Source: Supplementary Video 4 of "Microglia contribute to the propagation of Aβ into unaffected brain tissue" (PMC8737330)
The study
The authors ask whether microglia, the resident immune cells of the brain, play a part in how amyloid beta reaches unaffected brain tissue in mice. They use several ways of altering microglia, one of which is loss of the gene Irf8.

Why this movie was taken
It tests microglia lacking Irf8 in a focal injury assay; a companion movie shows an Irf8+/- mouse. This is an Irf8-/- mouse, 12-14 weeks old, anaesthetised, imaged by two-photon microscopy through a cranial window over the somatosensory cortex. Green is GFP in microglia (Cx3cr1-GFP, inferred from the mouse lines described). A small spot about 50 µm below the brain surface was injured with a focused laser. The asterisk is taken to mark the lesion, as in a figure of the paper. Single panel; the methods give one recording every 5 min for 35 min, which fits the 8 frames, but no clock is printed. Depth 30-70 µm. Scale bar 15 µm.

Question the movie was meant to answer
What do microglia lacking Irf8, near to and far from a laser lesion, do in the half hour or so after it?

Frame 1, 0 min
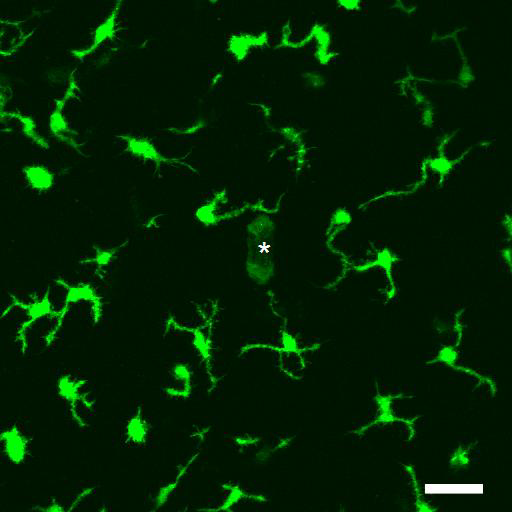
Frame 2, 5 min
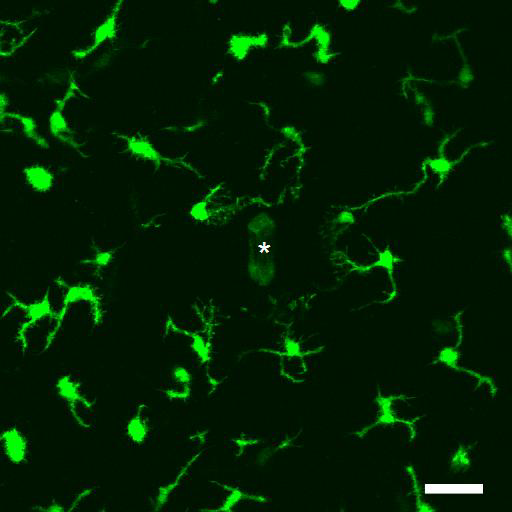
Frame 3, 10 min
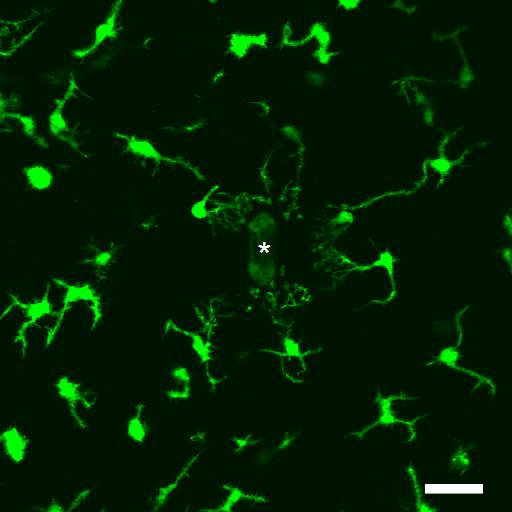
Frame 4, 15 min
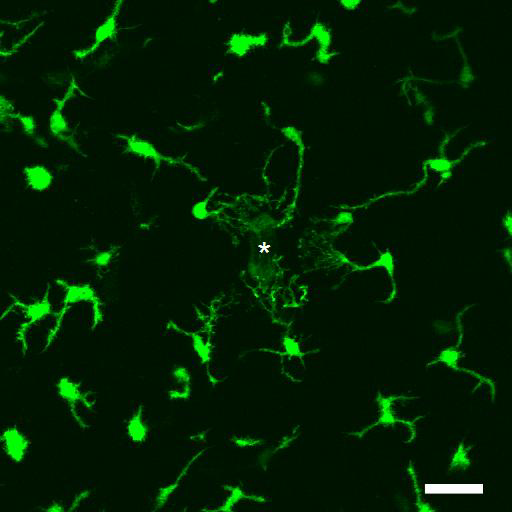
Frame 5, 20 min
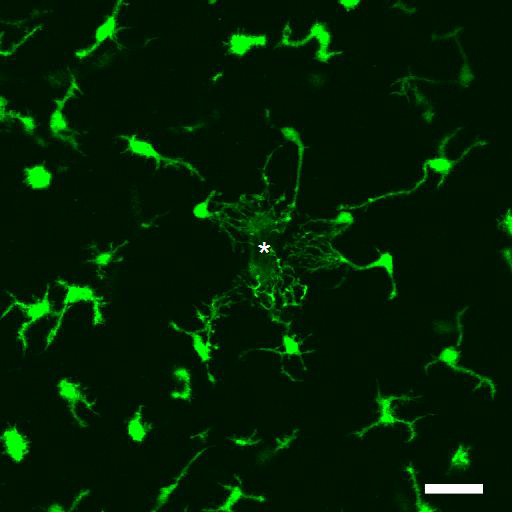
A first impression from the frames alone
Fast directed growth despite a genotype in which P2ry12 is reported to be strongly reduced, with enclosure that levels off. Seen: lesion-facing growth by 5 min, front advance of about 1 µm/min, contact at both ends by 15 min, then a plateau with part of the outline bare. Established: P2Y12 supports microglial chemotaxis to laser damage, and P2ry12 is reduced in Irf8-null microglia in other work. Inference: steering may need little P2Y12 or use another sensor, while full enclosure needs more branches or later signals.

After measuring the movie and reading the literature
Irf8-null microglia next to wounds still reach them
In one movie, all four microglia lacking Irf8 whose cell bodies lay within 30 µm of a tiny laser wound sent branches toward it within 25 minutes, while most cells farther out did not; the paper already plots this near response, and the movie cannot say whether the damage sensor P2Y12 is involved.

What cannot be tested comes first: P2Y12 was not measured or blocked in this movie, nor in any passage of the paper I found, so the mechanism is open. There is one Irf8-/- lesion.

Microglia normally send branches to a small wound within minutes, guided largely by ATP and ADP acting on P2Y12. The first reader noted that Irf8-null cells, expected to have little P2ry12, still do so quickly and then stop before enclosing the wound.

The directed growth is real and short-ranged. Of cells with somata within 30 µm of the wound, 4 of 4 gain signal on the wound side by 25 min; at 30-60 µm 1 of 13 does, and beyond that 0 of 10. Signal within 10 µm of the wound rises about 3.7-fold by frame 5, with no such gain at 52 sham centres. The median edge moves at about 0.9 µm/min between 5 and 15 min.

Other parts are weaker. At 5 min fine fans are visible, but area has not risen and cover has fallen. One process already lay 1.5 µm from the north end at the start. The east front is still advancing to frame 6, after which the focal plane jumps, so the plateau is not a demonstrated stop. Final cover is 75% against 97% in the Irf8+/- movie, but it ranges from 61 to 83% with threshold, and the wounds are not matched.

The paper plots the main result: all cells within 30 µm respond in every genotype, no significant speed or distance difference is listed there, and the deficit lies farther out, though the text says only that the response is diminished. It finds more responders at 31-60 µm than I do, binning by process position. Its own Irf8-/- panel shows a sparser, later response, so this field may be favourable. Imaging and analysis were not blinded.

On mechanism, P2ry12 RNA is strongly reduced in Irf8-null brain and protein almost absent in retina. That microglia can steer without P2Y12 is published: null cells move toward a laser wound in vivo but pause about 40 µm away and barely converge by 30 min. Cells here arrive by 15-25 min, which suits some remaining P2Y12 at least as well as another sensor. Separate steering and enclosure signals are not needed.

Next: P2Y12 staining, then an antagonist at lesions matched for size and distance. As it stands this is an ordinary, mostly plotted result with an untested mechanism.

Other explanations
1. Residual P2Y12 still steers the near cells (about 50%, compatible with the best explanation; untested). For: Irf8 loss lowers P2ry12 rather than deleting the gene (retina log2FC -2.5); P2Y12-null cells barely converge by 30 min in vivo (0.033 against 0.296) and pause about 40 µm out, whereas cells here arrive by 15-25 min. Against: P2RY12 staining almost absent in Irf8-null retinal microglia.
2. A P2Y12-independent sensor (about 25%; untested). For: P2Y12-null microglia orient and move to laser wounds. Against: they converge slowly; in Irf8-null retina P2ry13 and Adora1 are also down.
3. Favourable field (about 65% as contributor). For: a process already 1.5 µm from the north end and east processes about 14 µm away at frame 1; sparser response in Fig. 2b. Against: 4 of 4 near cells respond, and the paper has 100% at 0-30 µm.
4. Focal shift shapes the frame 7-8 level (about 60% as contributor). For: checks. Against: area already level over frames 5-6.
5. Separate sensing for steering and for enclosure (about 5%; untested): nothing here requires it.
6. Drift or display artefact for the whole finding (<3%): shifts at most 0.5 px up to frame 6, sham centres flat.

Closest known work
PMC8737330 (source; opened in passages): nearest result. Same experiment, near response plotted. Left over: coverage, contact times, cell-by-cell map of this field.
PMC7769883 (opened): nearest on mechanism. P2Y12-null microglia orient and move to laser wounds in vivo. Different: pause near 40 µm, poor convergence at 30 min, similar to control at 62 min. Left over: Irf8-null cells near a wound appear to converge sooner, with unmatched lesions and P2Y12 unmeasured.
PMC8454118 (opened): Irf8-null retinal microglia, P2ry12 down and staining almost absent, fewer cells near laser lesions; days, no process imaging.
PMC10461927 (opened, preprint): Irf8 knockout adult brain microglia, P2ry12 RNA drastically down; no injury imaging.
PMC11266354 (opened): the P2ry12 passage returned concerns Mafb loss; not used.
PMC3546867, PMC3498170: seen in search only. Haynes 2006 not opened, cited only through PMC7769883.

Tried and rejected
Automatic lesion outline leaked onto processes in the main movie; replaced by ellipses. Three thresholds agree on approach over frames 2-4 but not on final cover, and the highest gives an unsteady late front. Drift and whole-field change rejected. Comparing speed between the two movies rejected: unmatched wounds and start distances, and a closing dense ring is a different quantity from a few tips. 'Growth by 5 min' as an area gain was not supported. Numeric source data for Fig. 2 could not be obtained. Tests needed and not possible here: P2Y12 protein, P2Y12 block, matched lesions.

